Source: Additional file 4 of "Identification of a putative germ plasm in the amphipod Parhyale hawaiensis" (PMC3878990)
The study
The authors examine a small cytoplasmic region at the cortex of the one-cell embryo, which they call the RNA-containing body (RCB). They remove it and ask what it does in early development.

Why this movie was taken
To compare living embryos after two operations done at the one-cell stage, about 2 h after fertilization. Left panel (A, "Control"): embryo pierced with a glass needle about 100 µm from the RCB and gently squeezed, losing a comparable amount of other cytoplasm. Right panel (B, "RCB-ablated"): embryo pierced at the RCB and squeezed so that the RCB and surrounding cytoplasm came out. Both are lateral views; in A anterior is to the left (not stated separately for B). The time-lapse starts at the eight-cell stage (normally four macromeres and four micromeres). Greyscale, incident cold light, no fluorescent marker, 25°C in sterile artificial seawater. An arrow in A is added by the authors. No clock or scale bar is seen in the first and last frames; frame interval not stated.

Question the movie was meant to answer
How do the cells of each embryo divide, move and arrange themselves over time, and do the two embryos differ?

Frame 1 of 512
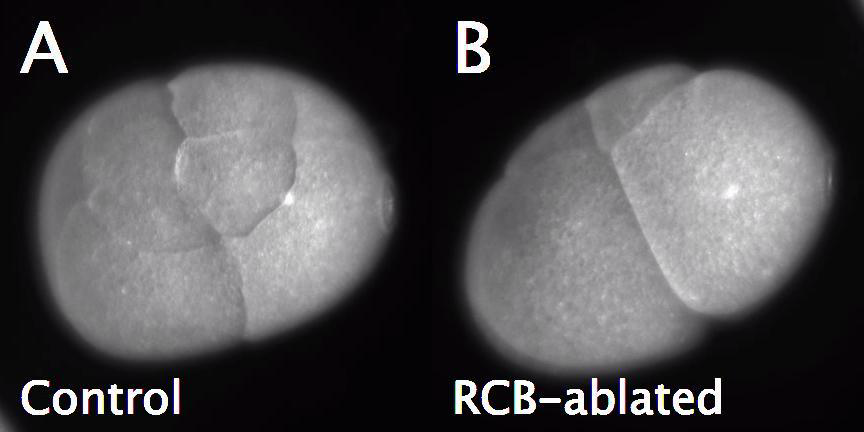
These two Parhyale embryos are in early cleavage, dividing a yolk-filled egg completely into separate cells without growing. In this species the third division is normally unequal, giving four yolky macromeres and four micromeres, and lineage tracing has shown that each of the eight cells is already biased toward a fate: ectoderm or visceral mesoderm from the macromeres, and mesoderm, endoderm or germ line from the micromeres. Later, the descendants normally divide, separate from the yolk and gather into a germ disc, so cell behaviour must be coordinated across the embryo. The experiment asks whether cortical cytoplasm containing the RCB supplies something these programmes need, with the control accounting for wounding and lost volume.

Both embryos have survived surgery and completed unequal cleavages. In the control, at least three and probably all four micromeres face the viewer as a cluster of smaller cells: two stand out clearly and two paler ones lie anterior to them. Large, yolk-rich macromeres surround the cluster, with tight contacts between them. The ablated embryo instead shows two very large blastomeres, probably macromeres, meeting along a straight boundary, with at least one smaller cell wedged beside them, so losing the RCB has not abolished cytokinesis or all size asymmetry. The two views therefore expose different cells, and a difference in cleavage pattern cannot be judged yet. Without markers, scattered light reveals cell outlines and granular yolk, but not fate.

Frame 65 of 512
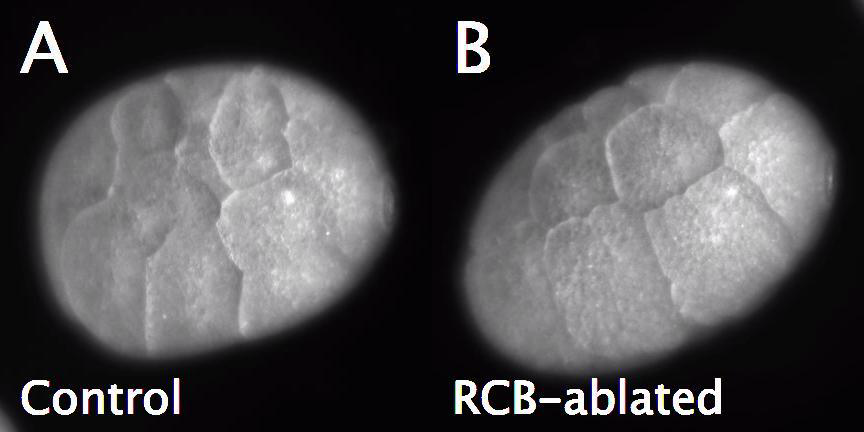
Both embryos keep cleaving and largely in step: division activity peaks near frames 17-18 and again near frame 52 in each, with a quieter phase between, probably taking them through roughly the 16-cell stage towards 32. In the ablated embryo, both large blastomeres first split along planes roughly parallel to their shared boundary. The daughters pause with smooth, rounded edges, then the visible pair cuts across that axis almost together, each giving a smaller cell and a larger, yolkier sister. Their spindles have therefore probably turned by about 90° and sat off-centre.

In the control, macromeres furrow at frames 14-18 and neighbouring micromeres follow by about frame 20; afterwards the small cells slide against and partly over one another. In the second wave only the posterior macromere daughters divide clearly by frame 54, while the anterior ones on this face are still undivided at frame 65. The exposed control cells are thus less synchronous than the exposed ablated cells, although different lineages are in view.

Cell edges turn ragged around divisions and smooth out between them, consistent with cycling actomyosin tension and remade contacts. The cell-cycle timer and cleavage machinery work without the RCB. In Parhyale the handover from maternal to zygotic transcripts comes around the 32-cell stage [PMC3572164], so this phase probably runs mostly on maternal supplies.

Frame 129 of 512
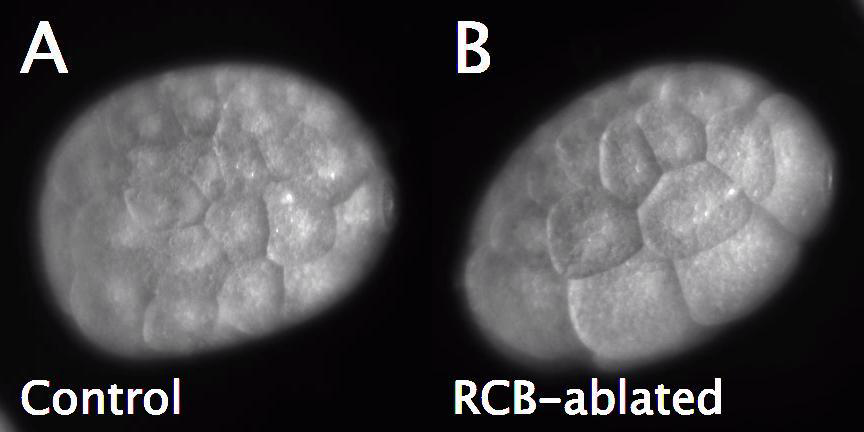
Both embryos go through another shared cleavage wave, peaking around frames 94-95 in each, so the ablated embryo is not falling behind the control's clock. Before it, the two differ. In the control, anterior macromere daughters finish the previous round late, around frames 68-74, and a tall cell in the micromere region becomes two by about frame 80. In the ablated embryo, the large exposed cells stay as smooth polygons from about frame 70 to 92. Control divisions are therefore staggered by lineage or position, whereas the exposed ablated cells divide nearly together; the different views could still contribute.

In the shared wave, one large ablated cell pinches from about frame 94 into a smaller cell and a larger sister, its upper neighbour splits in two, and the adjacent large cell finishes slightly later. The control's posterior macromere daughter divides in the same frames. Followed from the start, both it and the ablated large cells have now passed three rounds, so the ablated cells' greater size reflects unequal cleavage or the lineages on view rather than a missed round.

Hazy pale centres become common in control cells, probably yolk-poor cytoplasm around nuclei approaching the surface as yolk begins to segregate. They are less distinct in the ablated embryo. Neither embryo shows a clear gathering of cells into a germ disc yet.

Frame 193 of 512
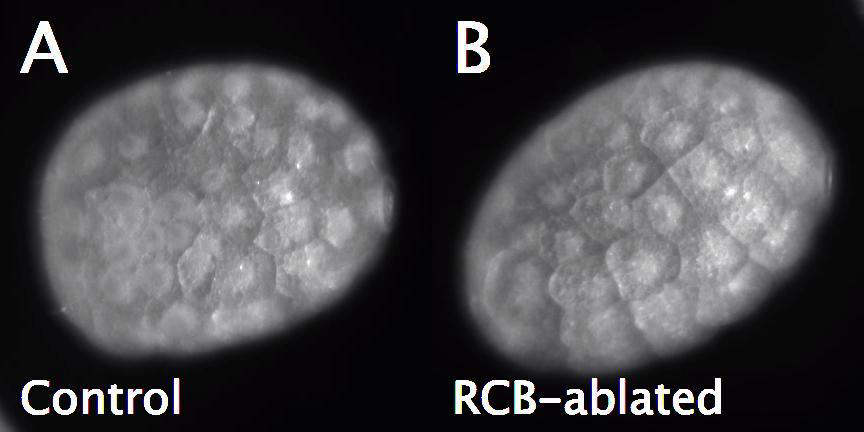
The control embryo now shifts from cleavage to arranging its cells. Its exposed cells divide again around frames 142-154, slightly after the ablated embryo's matching wave, and then go quiet on most of this face. Pale centres sharpen into discrete, spaced islands over darker yolk, probably cells drawing their yolk-poor cytoplasm and nuclei outward. Toward the anterior, cells overlap and slide against one another from about frame 156, and by frames 180-193 several pale cells with dark, probably nuclear, centres form a compact patch. In normal Parhyale, a rosette of micromere and visceral-mesoderm descendants marks the start of gastrulation; this patch may be that rosette, but lineage is not visible.

The ablated embryo is still mainly cleaving. Its exposed large cells divide around frames 137-150, pause as smooth polygons in orderly rows, then begin another strong wave at about frames 188-193, when tall cells at the yolky margin split crosswise. No comparable wave crosses the control's visible face then. The ablated cells are therefore keeping time, even dividing a little early, so their late yolk segregation is not explained by a slow cell cycle: they may stay longer in a cleavage mode, or belong to lineages that do. Pale centres now appear in many of them. No compact patch is visible on this face, although one could be hidden.

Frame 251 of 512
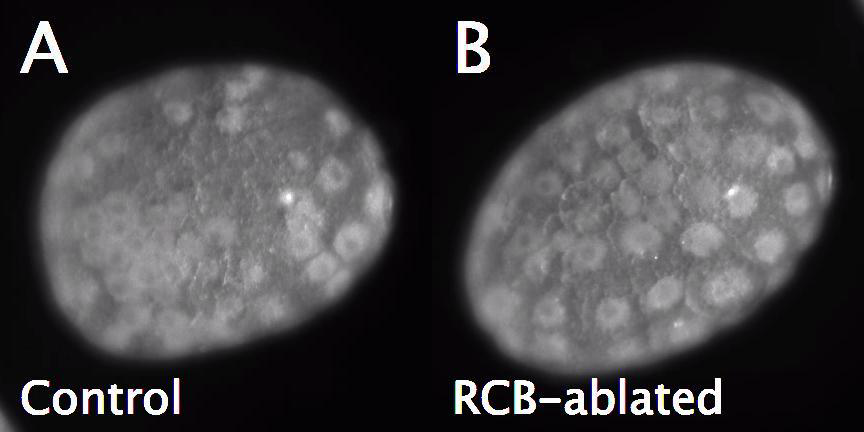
The ablated embryo now brings its pale cytoplasm to the surface and separates it from the yolk, a step the control had already begun, so yolk segregation does not require the RCB. Its cells no longer divide in near unison. After the strong wave near frame 192, two neighbours pinch in around frame 212, one visibly peanut-shaped, while others near the upper flank split around frames 232-244. Their outlines then fade, leaving round, yolk-poor islands spread across this face; some have a darker centre, probably the nucleus. Yolk is probably being left beneath and between them. These cells reach the island stage late despite dividing on time, so the change looks like a prolonged cleavage phase, or a different lineage in view, rather than a slowed clock.

In the control, divisions are fewer and scattered, around frames 207-232, so cycles have probably lengthened there. The anterior patch broadens and gains small cells, probably by division and perhaps by recruitment, while the mid-flank becomes mostly exposed granular yolk and islands persist posteriorly. That pattern fits early germ-disc aggregation. The ablated embryo shows no such gathering here, but because its yolk segregation comes later, failure to aggregate cannot yet be inferred.

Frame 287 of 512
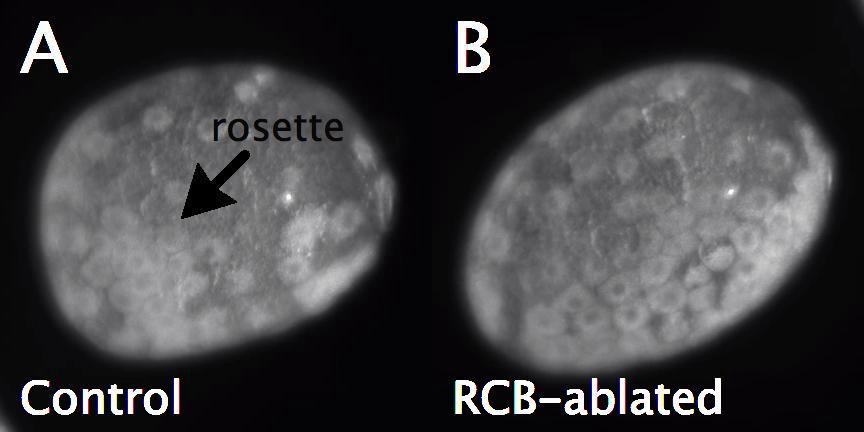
Both embryos are now gathering cells, so migration and cell packing can begin without the RCB. In the ablated embryo, the formerly scattered cells condense along the lower flank and one end. Packing starts at that end around frames 257-263, then extends along the flank until the gaps close into a dense sheet, leaving sparse cells over exposed yolk opposite. Division contributes as well as convergence: one cell at the sheet's edge loses its dark nuclear centre and lengthens into an oval by about frame 278, pinches at frame 284 and is two cells by frame 285. Other cells, with dark, probably nuclear centres within pale rims, simply come closer together. Cells likely crawl over the yolk and adhere on meeting, though protrusions are not resolved.

In the control, the authors' label confirms the anterior patch as the rosette. A second group compacts posteriorly: separate cells merge into a continuous band, and a lone neighbour closes on the clump beside it by frame 281. The ablated embryo therefore can aggregate, but no distinct rosette appears within its sheet. Whether that reflects missing organisation, or a rosette hidden from this view, remains open.

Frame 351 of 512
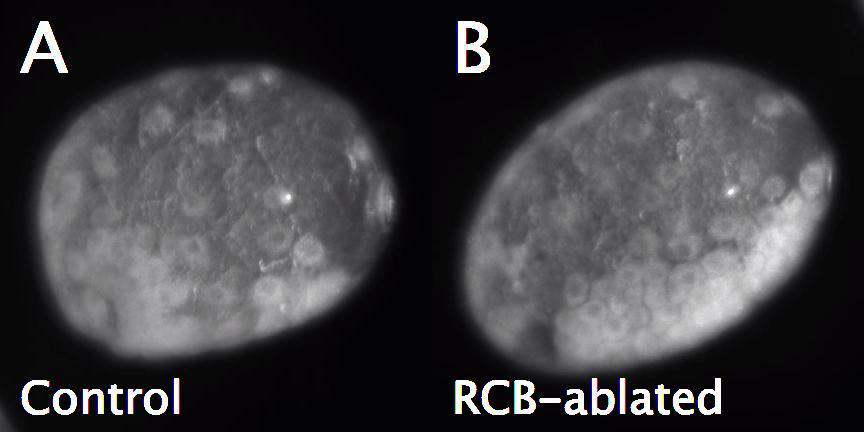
Both embryos keep concentrating cells on one side of the yolk, but through different local arrangements. In the ablated embryo, the sheet along the lower flank becomes smaller-celled and more crowded, and division within it is visible: around frames 315-324 two neighbouring cells swell and lose their dark nuclear centres, at least one divides, and small round cells stand proud of the sheet until about frame 332 before settling back among their neighbours. Dividing cells thus seem to loosen their contacts briefly, then re-adhere. The sheet's ends draw away from their surroundings: by frames 340-351 a few round cells stand apart at one end, and the bare, dark strip of yolk at the other has become steadily starker. Cohesion and compaction therefore continue without the RCB, yet no distinct rosette is visible on this face.

In the control, the rosette region remains a dense anterior patch, but its cell outlines blur. In normal Parhyale, rosette cells sink beneath neighbouring ectoderm; overlapping layers could explain the blur, although internalisation is not resolved here. The posterior clump proves transient: it fuses with its neighbour by frame 319, then loosens into separate cells from about frame 330, the lowest joining the marginal band. Cells thus exchange contacts while probably crawling toward the forming germ disc.

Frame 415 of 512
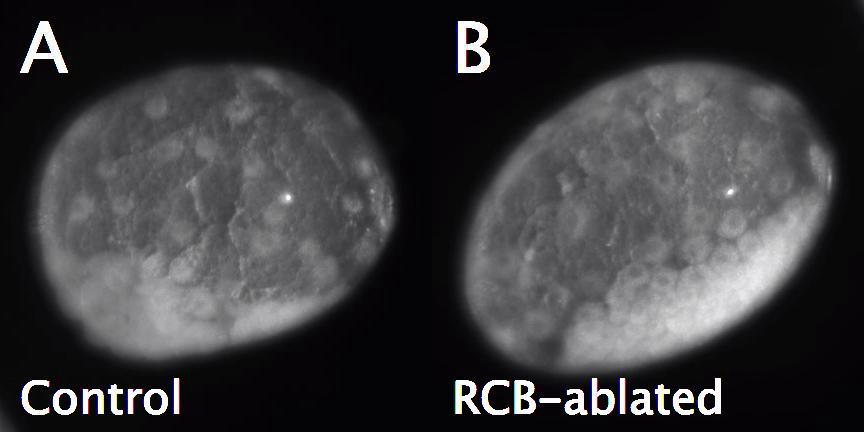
Both embryos keep enlarging and compacting the cell sheets along the yolk margin, and division continues to feed that gathering. In the control, a round cell beside the posterior band becomes two smaller neighbours by about frame 362. Over the same frames a large cell at the trailing edge of the anterior patch shows two dark, probably nuclear, centres in place of one, so nuclei are dividing there too. High on the flank, an islet stretches into a bar, and small cells occupy its place by frame 383, probably after division. The pale anterior region draws down into a denser mass, with a narrow cleft separating it from the posterior band, so the two groups have not joined on this face. Ragged furrows cross the flank's yolk, and a dark gap opens around frames 400-404, probably as yolk-rich territories pull apart under cortical tension.

In the ablated embryo, round cells at one end join the sheet, and its outlines blur as cells become smaller and tightly packed. Crowding, overlap or focus could explain the blur, so it does not demonstrate internalisation. A bare strip still bounds the other end, and no distinct rosette is visible. Recruitment and compaction therefore continue without the RCB; what differs visibly is their spatial organisation.

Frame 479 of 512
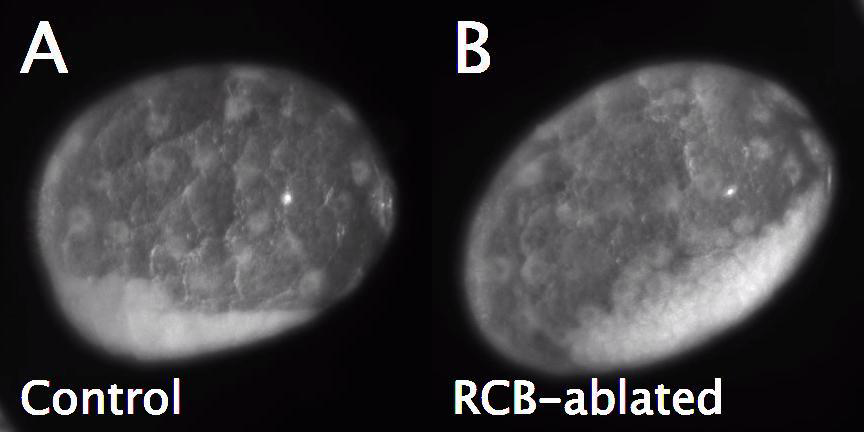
The control embryo is joining its two gathered populations into one germ-disc sheet. The cleft between the anterior mass and the posterior band narrows and is hard to find by about frame 447. The lumpy cells along the margin then flatten into a smooth sheet with a sharp boundary, still stepped higher anteriorly. New adhesions and tension along the edge may drive this, though the sheet lies partly out of focus, which exaggerates its smoothness. The rosette can no longer be distinguished, which fits internalisation or covering by ectoderm, but neither is resolved. Over the flank, furrows now outline yolk territories, several with a pale centre, so some scattered islands are probably the nuclear regions of large yolk-bearing cells.

The ablated embryo also links up cells that had stayed apart. A small round cell appears in the bare strip at the sheet's end by about frame 427 and makes contact with the sheet by frames 437-439, leaving a thin tongue toward the cells beyond. The strip is bridged only partly: dark yolk shows there again by frame 479. The sheet becomes finer-grained and denser, and a round cell beside it meets the edge and loses its distinct outline by frame 479. Its inner margin stays scalloped, with larger cells bordering it. Aggregation thus persists without the RCB, but the edge is less orderly, probably through altered organisation or the cells on view.

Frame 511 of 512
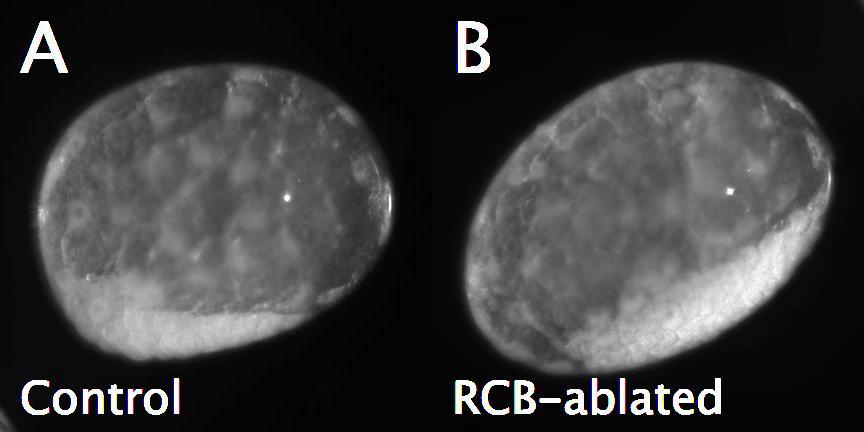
Both embryos end the movie with a compact cell sheet along one side of the yolk, and the ablated embryo is still adding cells at its sheet's inner edge by division. There, scalloped lumps resolve from about frame 484 into several round cells, some with darker, probably nuclear, centres. One of them loses its ring-like look and pinches at frames 492-493; by frame 494 two smaller cells lie apart in its place. Edge cells thus round up around division, as cells within the sheet did earlier, and probably re-adhere afterwards, although that is not seen here.

The focal plane jumps deeper at frame 498, which blurs the flank in both embryos. The round edge cells persist as soft shapes after the jump, so their hazy border is optical and does not show them flattening or merging; nor have the yolk-cell borders dissolved. The new plane reveals finely cellular texture in both sheets. The control keeps its stepped anterior end and sharp margin.

Thus division, yolk segregation and aggregation proceed without the RCB. What is missing on this face is a distinct rosette, suggesting that RCB-containing cytoplasm helps organise gastrulation. One embryo per treatment and a hidden far side limit that inference.

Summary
Parhyale embryos cleave a yolky egg completely, then move yolk-poor cytoplasm and cells to the surface and gather them into a germ disc. Both operated embryos followed this sequence. Their large cells divided in matching waves near frames 17, 52 and 94, without visible growth; the ablated embryo's fourth wave came slightly early (about frame 139, against 145), and it ran a strong fifth near frame 192 that the control's visible face lacked. By frame 193 the control had spaced, yolk-poor islands and a compact anterior patch, labelled the rosette by frame 287. The ablated embryo reached the scattered-island stage at about frames 212-251, then its cells converged along one flank from about frame 257. In the control, a separate posterior group formed, and its cleft from the anterior mass became hard to find by about frame 447. Cells kept dividing inside and beside the gathering sheets (for example frames 284-285 and 492-494 after ablation). They probably crawl over yolk and adhere, but protrusions and adhesion molecules are not visible. By frame 511 both had a dense sheet beside exposed yolk, the control's with a sharper inner edge.

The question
The movie answers this partly. It clearly shows that cells in both embryos divide, segregate yolk and aggregate (frames 1-129, 193-287 and 287-511). The visible difference is arrangement: the control forms an anterior rosette and a separate posterior group that later appear to join, whereas the ablated cells condense into one flank sheet without a distinct rosette on this face. Yolk segregation also appears later after ablation, though the division clock is not slow. RCB-containing cytoplasm may therefore help organise gastrulation rather than drive cleavage or aggregation. Internalisation and cell fate cannot be seen, the two views expose different cells, far sides are hidden, and there is one embryo per treatment.

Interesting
First, the control's posterior clump fuses with a neighbour by frame 319, then loosens from about frame 330, and its lowest cell joins the margin. Early contacts may be reversible, letting cells exchange partners; the loosening is clear, the mechanism a guess. Membrane-labelled tracking and cadherin perturbation could test it.

Second, the control's exposed cells divide in a staggered way (posterior macromere daughters near frame 52, anterior ones at 68-74), whereas the ablated embryo's large exposed cells divide nearly together and keep cleaving for longer before their cytoplasm separates from yolk. In another movie of the same study the authors report an asynchronous fourth division after the control operation and a synchronous one after ablation. RCB-containing cytoplasm may therefore help make cell-cycle timing differ between lineages, but different visible lineages could mimic this here. Histone-labelled nuclei, followed through several embryos per treatment, would separate these possibilities.

Third, furrows divide the control's exposed yolk into territories, several with pale centres, by frame 479. These may be large yolk-bearing cells retaining nuclei and cortical tension. The furrows are fairly clear, but cell identity is uncertain. Nuclear and membrane labels with lineage tracing would test identity; laser cuts would test tension.

